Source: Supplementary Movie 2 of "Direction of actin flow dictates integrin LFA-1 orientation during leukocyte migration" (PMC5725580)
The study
The authors measure actin movement and the orientation of the integrin LFA-1 in Jurkat T cells (human T cell line) on coated glass, using several kinds of light microscopy.

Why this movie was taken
It is one of three matching movies of actin on different coatings: ICAM-1 (the LFA-1 ligand), anti-CD43 antibody (a non-integrin substrate), or both. This one is anti-CD43 IgG, 10 µg/ml. Left: live structured illumination (super-resolution) image of actin labelled with lifeact-mNeonGreen, shown in grey. Right: optical flow vector map of the same cell, computed from the images. Vector colour gives direction, read from the centre of the colour wheel to its rim (blue up, green right, yellow down, red left); vector length gives speed. No speed scale is printed in the movie. About 1.3 s per frame, 20 frames, no clock. Scale bar 5 µm.

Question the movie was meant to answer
How does actin move in a T cell on a non-integrin substrate, in which direction and how fast, at the cell edge?

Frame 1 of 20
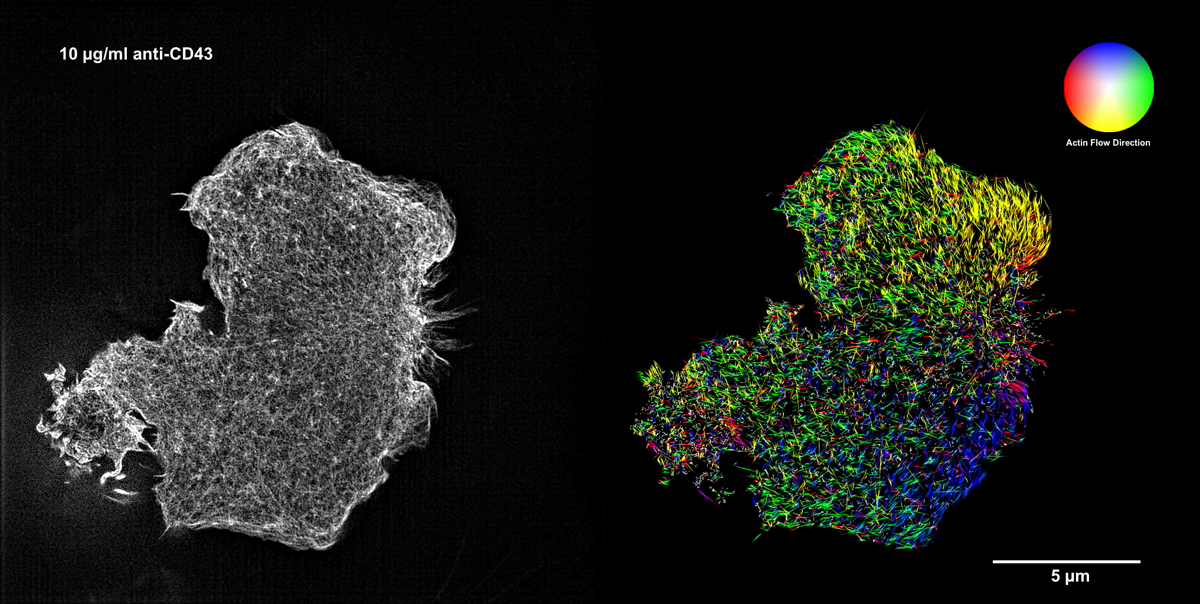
This Jurkat T cell has spread thinly on anti-CD43, held by a surface glycoprotein rather than by LFA-1 bound to ICAM-1. Lifeact reports its filamentous actin, which forms a fine mesh across the contact, denser bundles or folds along much of the margin, and several thin filopodia-like spikes on one side.

In such cells, actin generally polymerises against the edge membrane, often as Arp2/3-branched networks. Membrane resistance and myosin pulling drive the network back toward the cell centre as retrograde flow. Where LFA-1 binds ICAM-1, talin can couple it to this moving actin, so that the integrin resists the flow and transmits force. Here that ligand is absent, so the movie probes flow without the LFA-1–ICAM-1 clutch, although CD43 may itself couple to actin, since ERM proteins bind its cytoplasmic tail (PMC7073024).

The cell is already running retrograde flow. At the two broad lobes flanking the spikes, long, aligned vectors point inward from the margin and toward each other; at the spikes between them, inward vectors are sparse and patchy. The opposite side moves inward less uniformly. The central mesh has shorter, mixed vectors, suggesting slower or locally disordered motion, although tracking noise could contribute. The tip of the narrow, ragged extension lacks coherent flow and may be a retracting region, which one frame cannot establish.

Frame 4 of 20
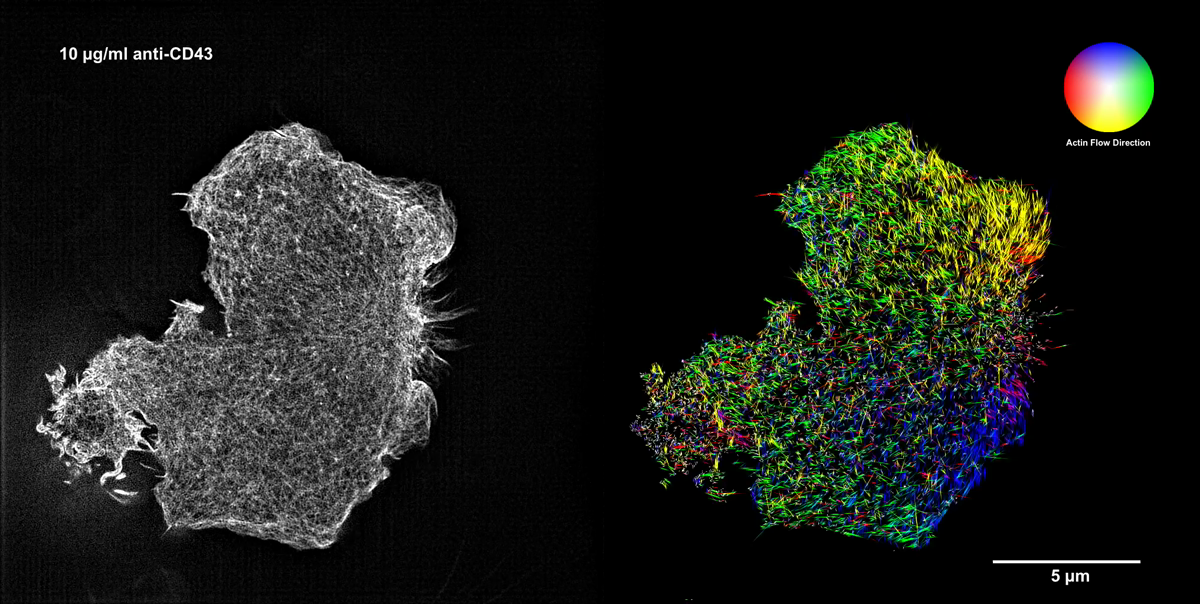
The cell keeps its actin moving inward without moving its edge, so polymerisation and retrograde flow are probably close to balanced. Over about 4 s the outline barely changes, yet the lobes on either side of the spikes keep long, aligned vectors pointing into the cell and toward each other, and actin texture there travels at roughly 20–25 nm/s. For the margin to hold its place while the network leaves it, new actin must be added there. No LFA-1–ICAM-1 bond is needed to sustain this flow, although one cell cannot show how much that bond would slow it.

Upward-directed flow from the lower lobe seems to reach somewhat deeper into the mesh by the later frames, but the change is close to the frame-to-frame variation. Where the streams converge, short, mixed vectors persist, as expected if actin slows and filaments are dismantled there, probably with help from cofilin. At the spikes, inward flow stays weak and patchy. The ragged extension's tip remains incoherent, with no clear retraction yet.

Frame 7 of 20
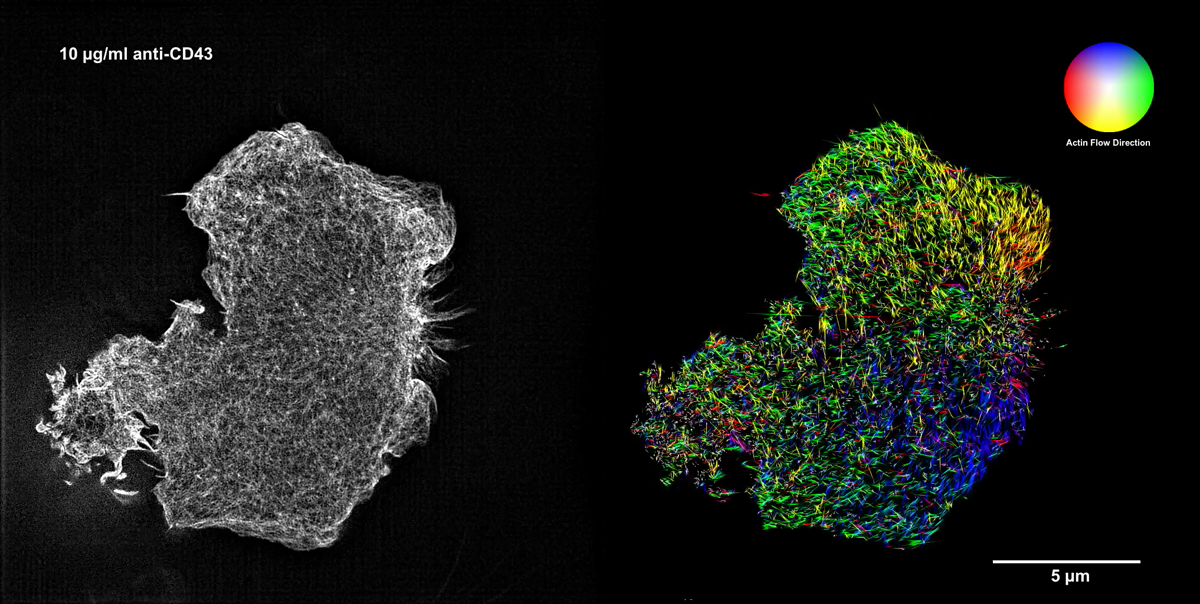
The cell sustains its retrograde flow for another 4 s or so, with almost no net movement of the edge, so actin assembly at the margin still appears to match the inward flow. Both lobes beside the spikes keep their long, aligned inward vectors, with only a few degrees of change in direction, so whatever drives the two streams is steady on this timescale.

I described the central mesh as mixed, but its vectors are biased away from the concave side and toward the spiked side. The streams therefore seem to meet off-centre, nearer the spikes. Because the outline stays put, drift of the whole cell is an unlikely cause; weaker inward flow at the spiked edge may let actin from the opposite side travel farther.

Away from the lobes, at the far corner of the cell's upper end, a single filopodium begins to extend by 0.1–0.2 µm, probably by polymerising at its tip, although a thin spike entering focus could look similar. Long, discordant vectors at the notch appear only in the latest frame and are probably a tracking error. Deeper flow from the lower lobe remains unproven, and the ragged extension still shows no clear retraction.

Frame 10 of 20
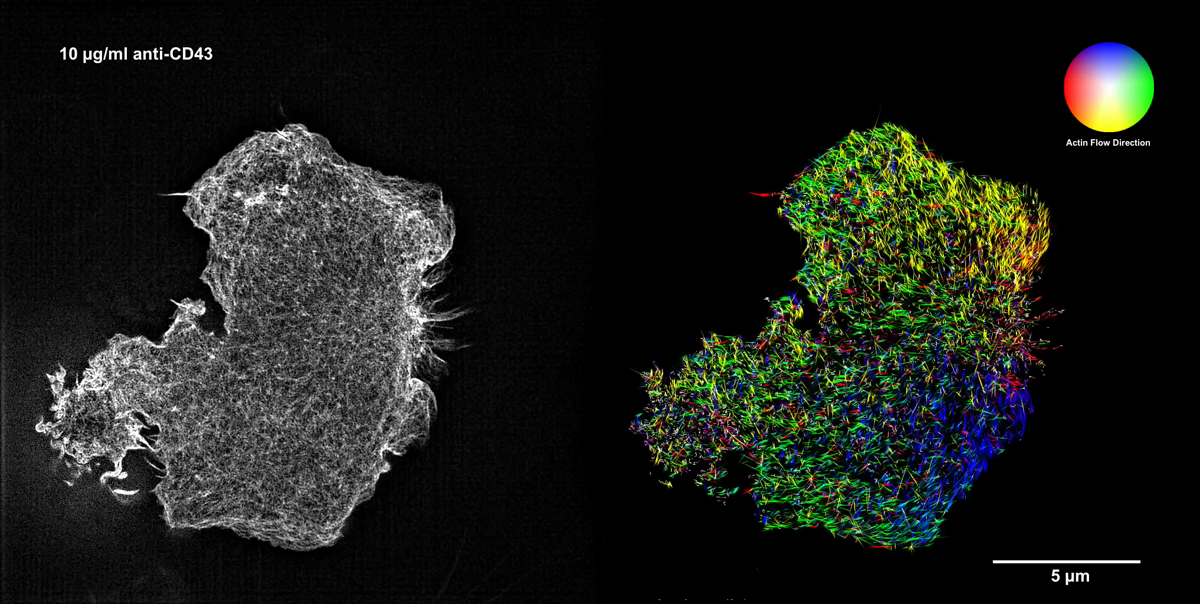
The cell keeps its edge nearly still while actin streams inward from both lobes, now for roughly 12 s in all, so this looks like sustained treadmilling, with assembly at the margin feeding the flow. The bias across the central mesh toward the spiked side also persists, which supports an off-centre meeting zone. The discordant vectors at the notch vanish by the next frame, as expected of a tracking error.

The new event is local: F-actin foci about 2 µm inside the margin, in the corner of the cell behind the single filopodium and about 6 µm from the upper lobe's stream, brighten progressively and join into a short cluster. Actin in this corner creeps inward at only about 6–7 nm/s, too slowly to gather so much signal in 4 s, so local assembly is likelier than delivery by flow. WASP–Arp2/3 foci are one candidate, known from T cells at antigen contacts (PMC4355629), but a membrane fold entering focus could look similar.

The filopodium carries outward vectors and has lengthened by a further 0.2 µm or so, about 60 nm/s, probably by polymerising at its tip. Motion along a uniform spike is poorly tracked, and a tilting spike could seem to grow, so this remains tentative.

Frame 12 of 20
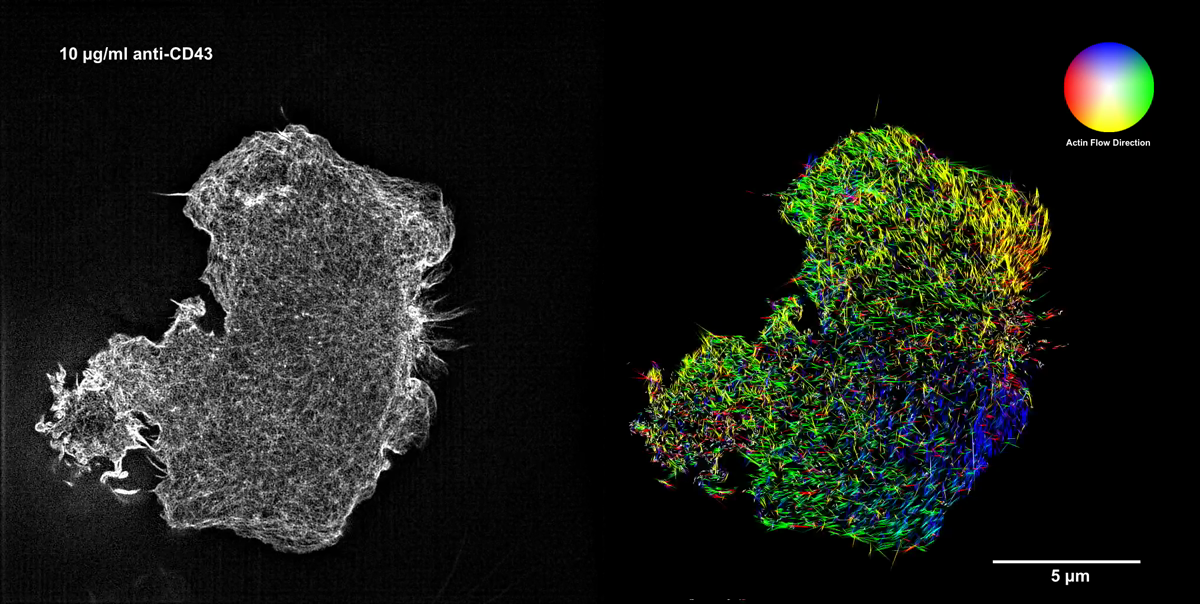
The cell keeps treadmilling actin through a mostly stationary edge, now for about 14 s. Both lobes beside the spikes still send aligned flow inward and toward each other, so the steady state holds without LFA-1–ICAM-1 bonds. The exception is the lower rim, which has begun to bulge outward by 0.1–0.2 µm at its fullest point, so assembly there now slightly outpaces the inward flow.

The F-actin cluster behind the filopodium persists but has stopped growing, and its foci look slightly looser. Assembly and disassembly may now be nearer balance there, or a fold may be shifting in focus. Around it, inward vectors from the adjacent margin are aligned, while a small discordant patch remains at the cluster, so the network's slow inward creep seems to pass a local disturbance.

The filopodium's outward vectors shrink in the latest frame, yet its faint tip still advances by 0.1–0.2 µm, so tip growth has probably not slowed; thin spikes are poorly tracked by flow vectors. A separate hair-like spike at the cell's apex brightens sharply, by growing or by swinging into focus.

At the ragged extension, the upper margin and neck show flow biased toward the cell body; only its tip remains disordered. It still does not visibly retract.

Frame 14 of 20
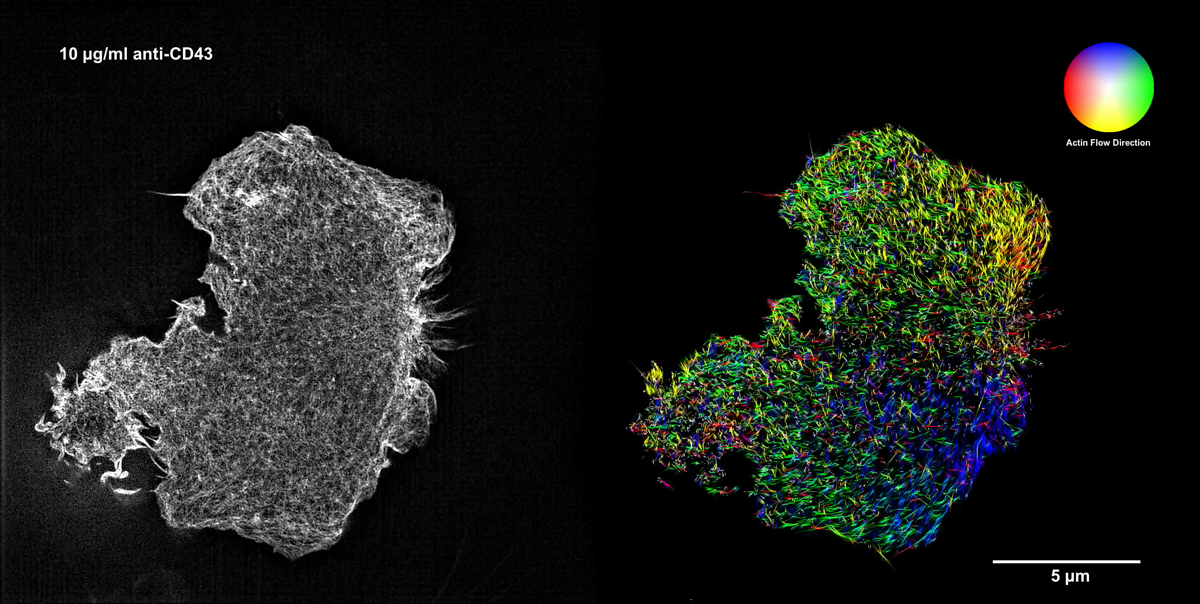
The cell reshapes two stretches of its edge while actin keeps flowing in from both lobes beside the spikes. On the concave margin, a cleft about 1 µm long and 0.2–0.3 µm wide opens within a frame or so along a faint seam already present, and a few short F-actin foci brighten at its inner end. Opening this fast suggests a network under tension that tears or peels locally, or a flap lifting off the glass; lifeact alone cannot tell whether membrane still spans the gap. At the lower rim the bulge advances by another 0.2–0.3 µm into a blunt point, so assembly there is clearly exceeding the inward flow. Most of the rest of the margin holds its place.

The F-actin cluster behind the filopodium has become more compact and brighter: its inner arm fades, leaving one main patch. Disassembly has probably overtaken assembly in that arm while the main patch still gains filaments, although a fold shifting in focus would look similar.

The filopodium keeps extending, with outward vectors along most of its shaft, consistent with continued tip polymerisation; its visible length has grown by about 0.75 µm in all. The thin spike at the cell's apex has faded, by shortening or by leaving focus.

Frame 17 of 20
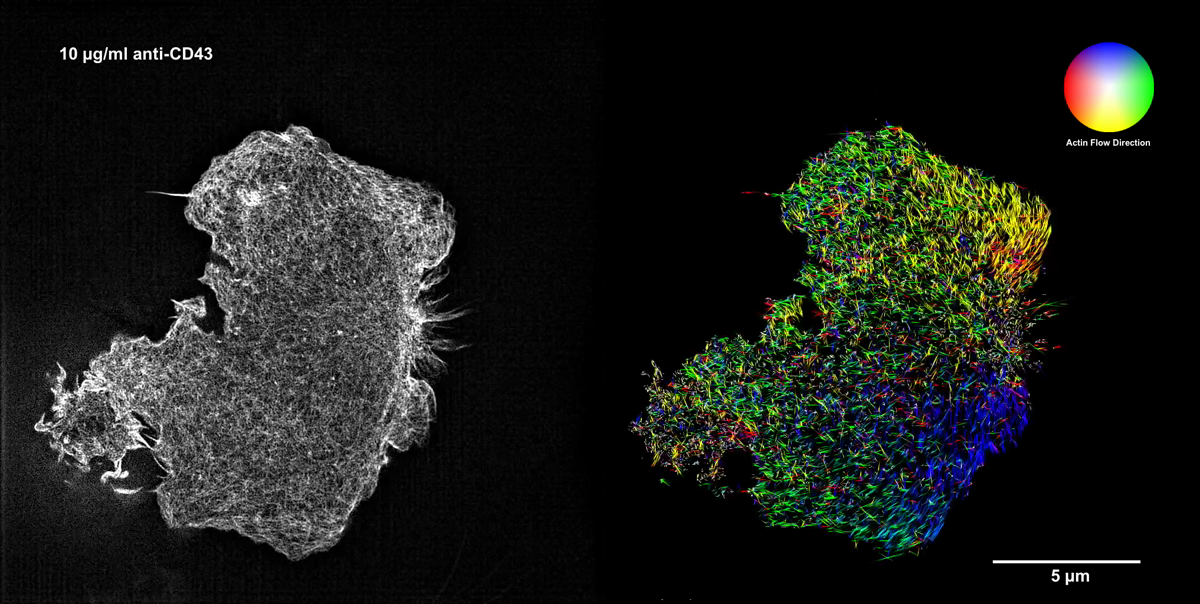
The cell keeps its actin treadmill running, now for about 21 s: both lobes beside the spikes send long, aligned vectors inward past a margin that stays in place. Filament assembly there must still be replacing what flows away, without LFA-1 held by ICAM-1. The lower rim's bulge has stopped advancing, so assembly and flow are probably near balance again, and the cleft on the concave side neither heals nor spreads.

The lower lobe sends a uniform stream toward the opposite lobe, and the upper lobe's stream turns inward near the spikes. Between the streams, the base of the spikes has only short, mixed vectors, and its bright actin moves at no more than a few nm/s; opposing flows may stall and filaments be dismantled there, although the spikes themselves are hard to track.

The filopodium beside the F-actin cluster has stopped lengthening, and its vectors become patchy, with some near the base pointing inward, so tip growth has probably paused. The cluster stays compact and continues to brighten, as expected if assembly outpaces turnover, or of a fold settling into focus. Its fixed position says little, because the surrounding network moves too slowly to carry it far in this time.

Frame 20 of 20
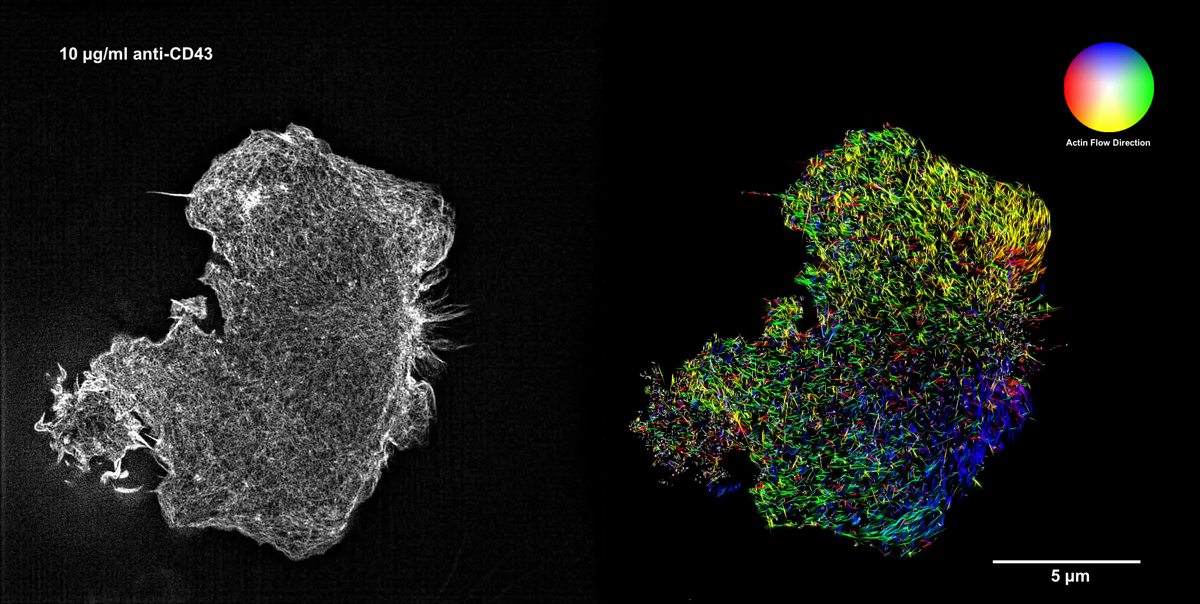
The cell ends the movie with its actin treadmill still running, about 25 s in all, past a margin that has barely moved except at the lower bulge, now up to about 0.4 µm beyond its starting line, and at the cleft, which remains open. Streams from the two lobes differ little from before: both still run toward the base of the spikes, and the extra scatter and small turns in the last frames lie close to the earlier fluctuations. Whatever combination of edge assembly and myosin pull drives them has not visibly changed.

The F-actin cluster behind the filopodium brightens a little more, with a short tail on one side, so the loss of its inner arm was not the start of its disassembly; continuing local assembly, or a fold shifting in focus, fits better. The filopodium keeps its length. The ragged extension never visibly retracts, which leaves my initial suggestion unsupported.

Thus, on anti-CD43, actin flows inward at the lobes without an LFA-1–ICAM-1 clutch, less coherently elsewhere. Followed against the scale bar, actin features at the lobes move at roughly 20–25 nm/s, and those in the central mesh at 5–10 nm/s. Whether ligand-bound LFA-1 slows or redirects the flow requires the matching movies.

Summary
This Jurkat T cell appears to run a steady actin treadmill while held through CD43. Filaments probably assemble at the membrane, and the network moves into the cell, driven in general by membrane resistance and myosin pulling, before being dismantled inside. Lifeact reports actin only, so these drivers are inferred.

For about 25 s (frames 1–20) most of the outline barely moves, while streams from the two lobes beside the spikes run toward each other. The central mesh drifts toward the spiked side, so the streams meet off-centre, at the base of the spikes, where bright actin is almost stationary and vectors are short and mixed. The lower lobe's stream runs partly along its margin.

Two edge events break the steady state: the lower rim bulges by up to about 0.4 µm, mostly in frames 8–15, and a cleft about 1 µm long opens in the concave margin around frame 14. By about 12 s, F-actin foci gather in the corner behind the single filopodium; they compact by about 17 s and keep brightening to the end. The filopodium's visible length grows by about 0.75 µm, almost all between frames 5 and 14, then holds. The ragged extension's tip stays disordered and does not clearly retract.

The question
Actin flows broadly inward from the edge on anti-CD43, most coherently at the two lobes; frames 1, 7, 12, 14 and 20 all show it. The direction is not simply perpendicular to the membrane: beside the spikes, flow runs obliquely or along the margin, and at the spikes it is mixed and nearly stalled. The vectors carry no printed speed scale, but following actin features in the live image against the scale bar gives roughly 20–25 nm/s at the lobes, 5–10 nm/s in the centre and on the opposite side, and no more than a few nm/s at the base of the spikes. These are estimates from one cell; Jurkat cells on anti-CD3 have been reported at 85–95 nm/s near the edge (PMC5778112). Sustained flow does not require LFA-1 bound to ICAM-1. The single cell in the ICAM-1 movie, measured the same way, has similar edge speeds (median about 8 nm/s within 1 µm of the margin, against about 10 here) and slower flow at 1–2 µm (about 4 against 7). One cell each cannot show whether the bond slows or redirects the flow.

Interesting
First, the F-actin cluster builds within seconds where surrounding actin moves at only about 6 nm/s, so local assembly is likelier than transport. It could be a WASP–Arp2/3 focus, or a membrane fold. I am confident it brightens, but unsure what it is. Imaging a membrane dye and WASP alongside actin, then adding the Arp2/3 inhibitor CK-666, would separate these.

Second, the oblique flow and the stalled meeting zone at the spikes suggest uneven myosin pull or uneven resistance there. The pattern persists, so I am fairly confident of it, but not of its cause. The cleft may be another sign of tension in the network, or a flap lifting from the glass. Myosin imaging, local inhibition, a membrane marker and tracking of sparse actin speckles would test this.

Third, the filopodium lengthens at about 60 nm/s while the adjacent edge stays almost still, so tip polymerisation may locally outpace retrograde flow. I am moderately sure, because a spike swinging into focus could also seem to grow. A membrane marker, a formin or Ena/VASP tip marker and three-dimensional imaging would help.

